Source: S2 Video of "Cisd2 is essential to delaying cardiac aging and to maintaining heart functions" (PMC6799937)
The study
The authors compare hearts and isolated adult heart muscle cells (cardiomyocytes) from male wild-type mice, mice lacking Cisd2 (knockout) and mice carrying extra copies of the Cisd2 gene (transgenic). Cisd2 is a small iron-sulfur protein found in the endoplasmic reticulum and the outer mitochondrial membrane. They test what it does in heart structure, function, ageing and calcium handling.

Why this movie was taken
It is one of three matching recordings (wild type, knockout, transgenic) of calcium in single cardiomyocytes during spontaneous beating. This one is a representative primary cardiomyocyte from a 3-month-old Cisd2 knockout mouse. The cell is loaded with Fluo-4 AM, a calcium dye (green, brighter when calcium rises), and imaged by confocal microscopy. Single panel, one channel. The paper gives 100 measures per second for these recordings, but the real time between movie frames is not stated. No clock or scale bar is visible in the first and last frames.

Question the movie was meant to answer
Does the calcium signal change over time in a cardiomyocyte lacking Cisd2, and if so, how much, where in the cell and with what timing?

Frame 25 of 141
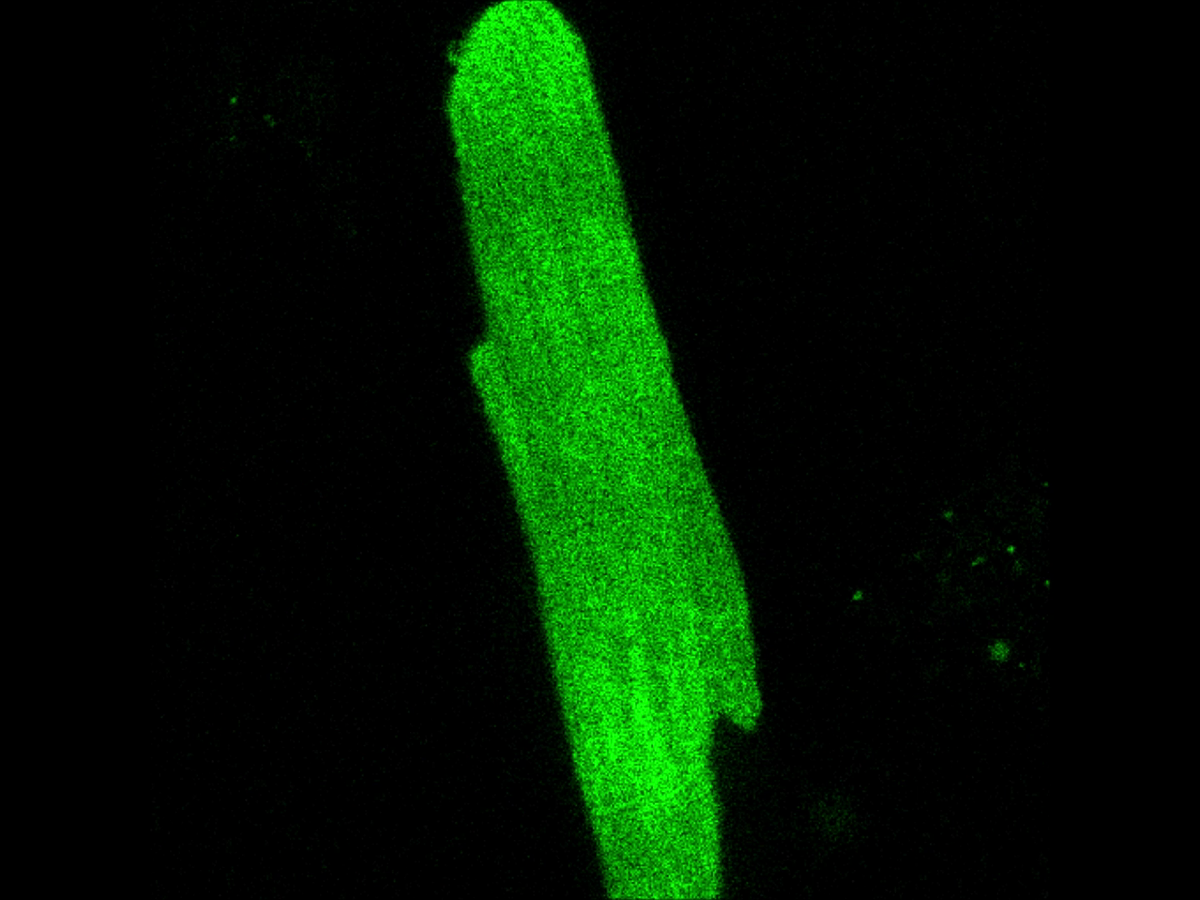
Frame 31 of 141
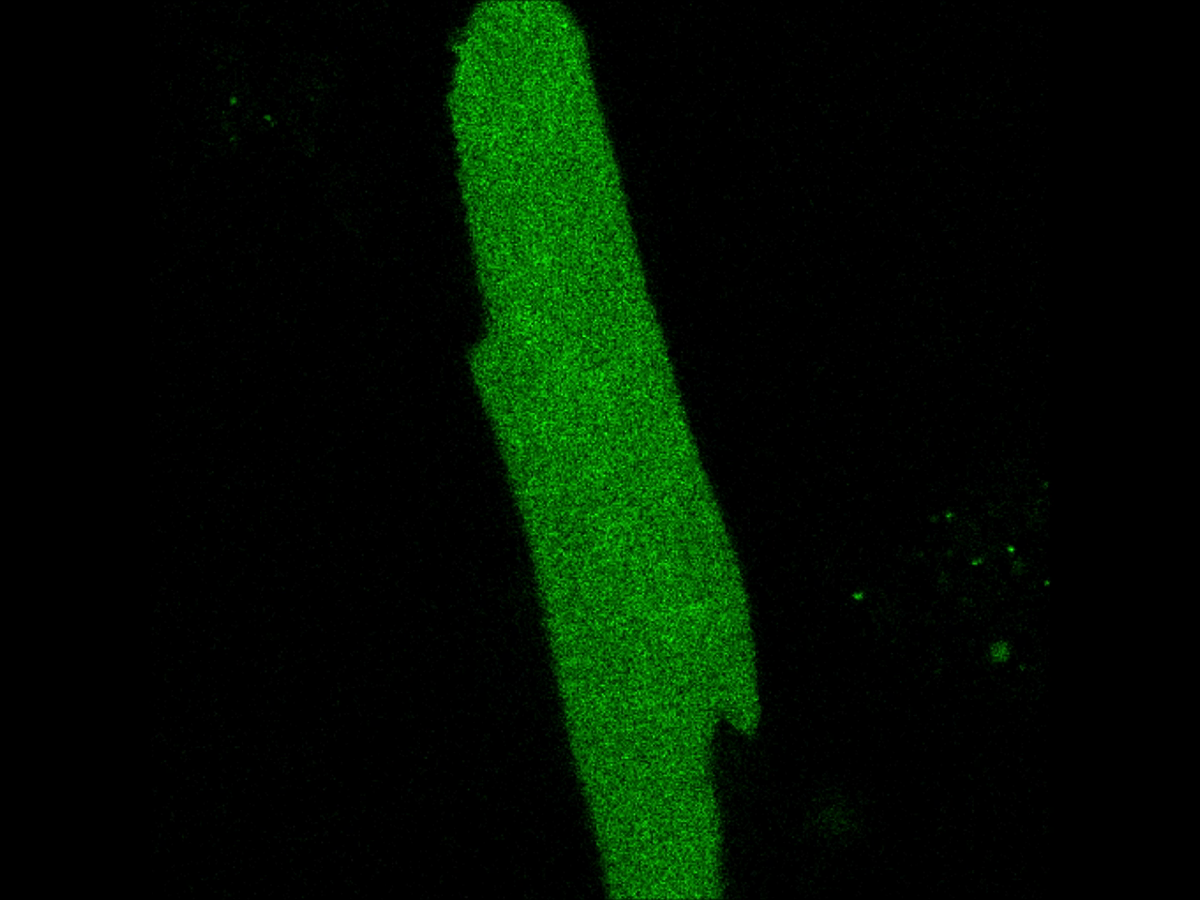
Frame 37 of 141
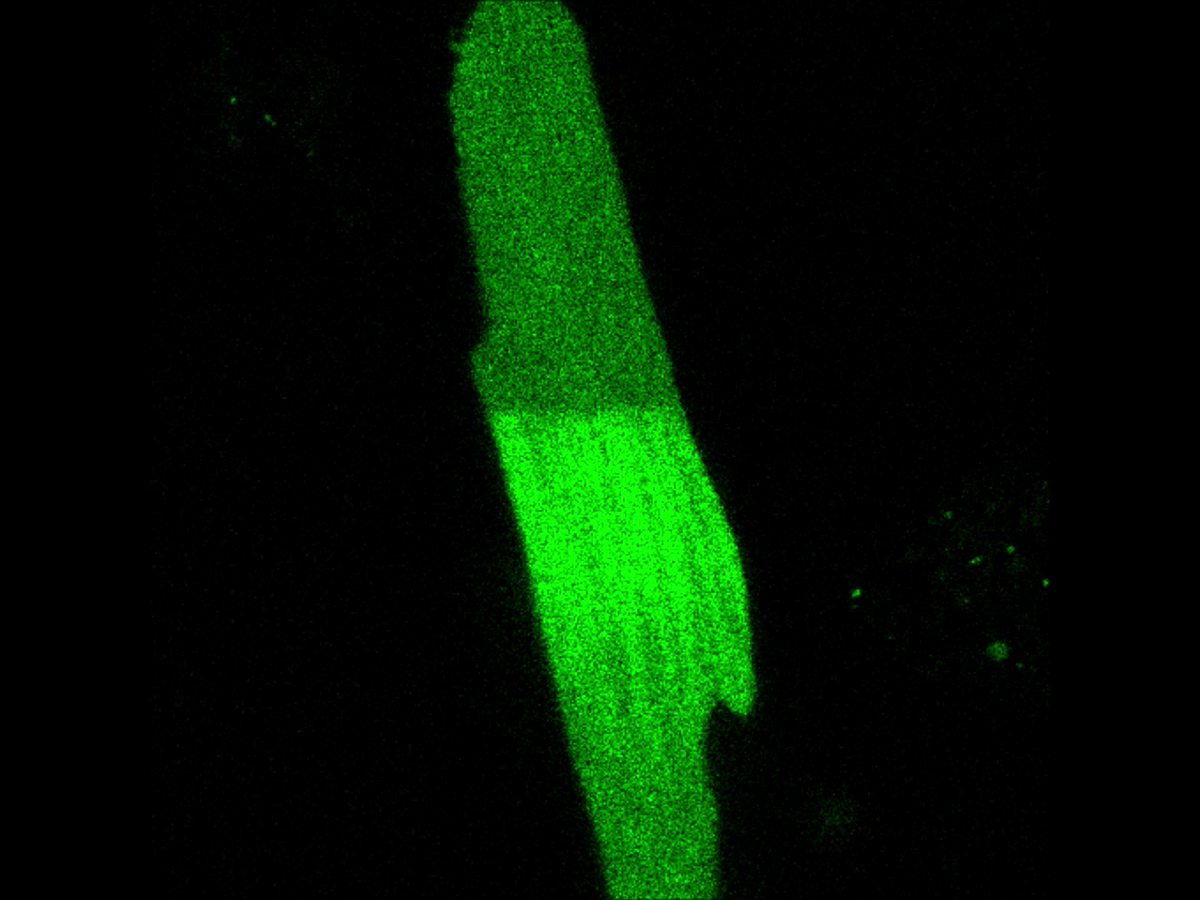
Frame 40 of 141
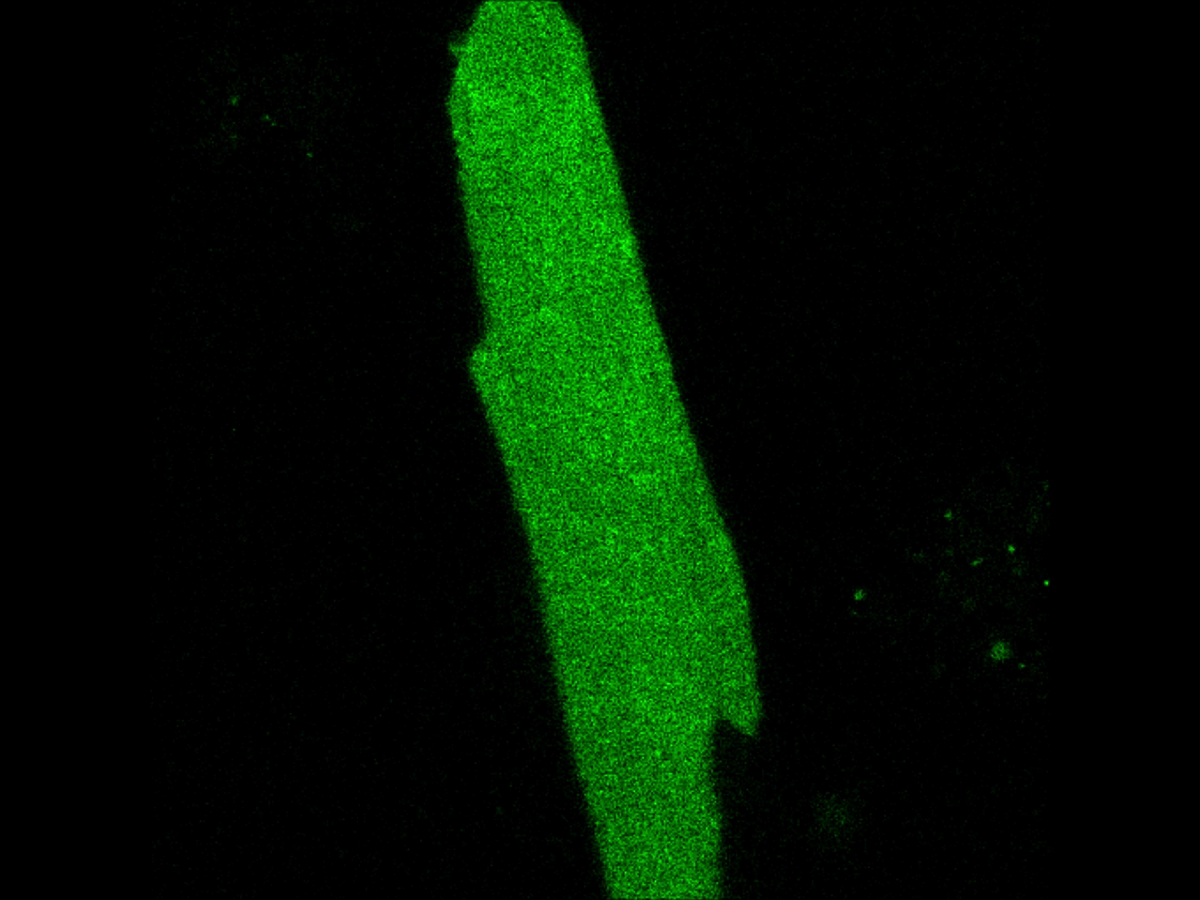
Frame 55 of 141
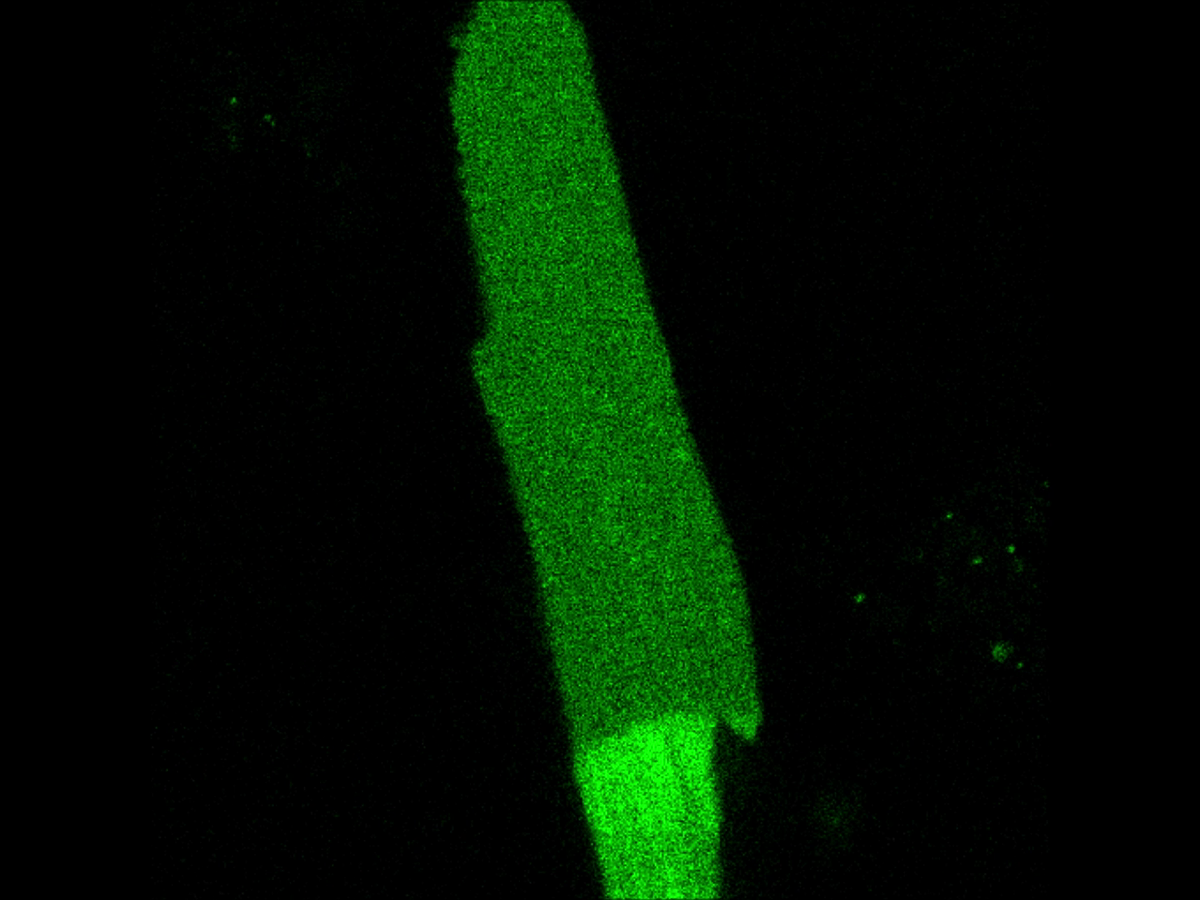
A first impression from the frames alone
Secondary release follows longer quiet pauses; the two cleaner beats follow the shortest pauses. Each scan is shown for three movie frames. Counting from the last clearly raised release scan to the next large release, the pauses are about 9 frames before event 2 (28 to 37), 18 before event 3, 15 before event 4, 12 before event 5, 9 before event 6 (103 to 112) and 21 before event 7. Events 2 and 6, after the shortest pauses, show no strong secondary release. Events 3, 4 and 5, after longer pauses, do. Event 1 also does, after at least seven quiet scans. Event 7, after a long pause, stays more raised at 139 than events 2 and 6 did, but the movie ends before its outcome is known. In cardiac muscle generally, a longer rest allows more store refilling and ryanodine receptor recovery, so a fuller or less refractory store could re-release after the beat. This pause dependence is an inference from few events. It is not in the background and could be an intrinsic rhythm of store overload.

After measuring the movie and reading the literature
Longer rests may precede longer calcium releases
In one mouse heart cell lacking Cisd2, the two briefest calcium releases followed the two shortest of six timed rests, but the release after the longest rest was cut off by the end of the movie and, with it included, the link is no longer statistically clear.

A heart cell that has rested longer can hold more releasable calcium and have more receptors ready to reopen. The first reader suggested that this explains why some releases in this Cisd2-knockout cell are followed by a second one. The direct tests (store content, voltage, programmed pauses, more cells) cannot be run on a movie, so that mechanism is untested.

What is seen is an ordering in one cell. The movie holds 47 scans, each shown three times, and seven whole-cell releases. The two clean releases, events 2 and 6, follow the two shortest of six timed pauses (2.5 and 2.9 scans) and rebound by only 0.18 and 0.22 of resting signal. Events 3, 4 and 5 follow pauses of 3.5 to 5.3 scans and rebound by 0.49 to 0.76. The order survives a single onset rule and any retrace time I tried.

The ordering is fragile. Area is perfectly ordered over five events (p 0.008), but rebound, the reader's actual claim, is not significant (p 0.12), and adding event 7 takes every measure above 0.05. Event 7 follows the longest timed pause. Its level is middling (1.37) or like the prolonged events (1.50) depending on how its start is defined, and the movie then ends. First peaks cannot test store filling because bright pixels are clipped.

The pixels say more about how the beats start. In 6 of 7 events the cell brightens along a front flat to the scan line, as near-synchronous onset would give; the bottom-edge releases in events 3 and 7 are tilted, like travelling waves. A strong local release precedes the front in 4 of 7 events and in 0 of 27 quiet scans. Local waves triggering action potentials, shown with voltage elsewhere, would explain this; here it is inferred. Small local releases also occur without a beat.

I found no prolonged re-release in the wild-type or transgenic cell, though the transgenic cell fires so often that it does not always reach rest. With one cell per genotype, nothing can be assigned to Cisd2.

The source paper plots single, regular peaks and peak heights. It reports unchanged Serca2a protein, raised sarcolipin mRNA, ectopic beats and longer QTc in knockouts, but I found nothing on pauses or second releases. Post-pause late release is already known in mouse cells with leaky ryanodine receptors. At most this is a new, unproven case of a known kind.

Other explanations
1. Chance ordering. For: the two clean beats being the two shortest pauses has probability 1/10 among e2-e6, or 1/15 with e1 (arithmetic), and the relation was picked after seeing the data; non-significant with e7. Against: area is perfectly ordered in e2-e6. About 0.5.
2. Irregular store overload or leak, with late release set by local activity. For: local precursors in most events. Against as a predictor of late release: e6 has a strong precursor yet is clean. About 0.3, overlapping with rival 1.
3. A large release lengthens the NEXT pause. Against: rho -0.43, p 0.40, wrong sign, 6 pairs. About 0.05.
4. Raster or display artefact. Slow scanning mixes place and time, so some re-releases may be waves passing in different parts of the cell; clipping hides peak differences. Against a pure artefact: in the knockout 8 of 47 scans are raised over 95% of rows, usually in consecutive pairs. But such scans are not unique to it: 2 of 50 in wild type, 1 of 48 in transgenic. About 0.1 as the whole explanation.
5. Repeated action potentials or early afterdepolarisations instead of store re-release. For: synchronous onsets. Against: the fits in late-release scans 9, 10, 29 and 34 gave no strong flat front. Not separable without voltage; about 0.3 as a contributor.

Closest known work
Nearest: PMC7619069 (opened at passages). Mouse RyR2-R420Q myocytes: about half show early afterdepolarisations after a pacing pause under isoproterenol, with late, disorganised calcium release and delayed decay of the transient. Same: a pause, then a prolonged disorganised transient in mouse myocytes. Differs: paced, voltage recorded, leaky receptor, adrenergic drive. Left as new: only that a possible similar pattern appears in one unpaced Cisd2-knockout cell.
PMC3857829 (opened at passages): Fluo-4 mouse ventricular myocytes; calcium waves trigger action potentials that give synchronised release. Same: slow waves giving way to cell-wide releases. Differs: FCCP and high calcium; no pause relation in the passages read.
PMC4395163 (opened, one methods passage): secondary calcium rise on the downslope, rabbit long-QT heart model with long-pause pacing. Differs: whole rabbit heart, drug-induced.
PMC6799937: source.
Seven searches gave no paper linking Cisd2 to pause-dependent re-release.

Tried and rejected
Repeated frames: one frame per scan used. Bleaching or drift: resting signal falls about 5%, 105 to 99, too little to make the pattern. First-peak height as a store measure: rejected for clipping. The pause, duration and correlation results of a check used windows running into the next event and were discarded; redone at three thresholds. Inconsistent onset rule for e3 and e7: redone with single rules and four retrace times; order unchanged, but e7's level proved to depend on the rule. Large release lengthening the next pause: not supported.
Against a clean genotype contrast: the transgenic cell has runs of 4 and 5 raised scans from closely spaced waves, with next-scan means up to 1.39, so it does not always reach rest; wild-type fronts gave slopes 0.13-0.30, less than the 0.37 expected from its axis, so they are only partly tilted. Transgenic front slopes were judged by eye only. A first local-patch measure was less specific: 4 of 27 quiet scans also exceeded 1.2 (1.23-1.39), so small local releases occur without a beat. Beating-movie motion traces: too coarse.

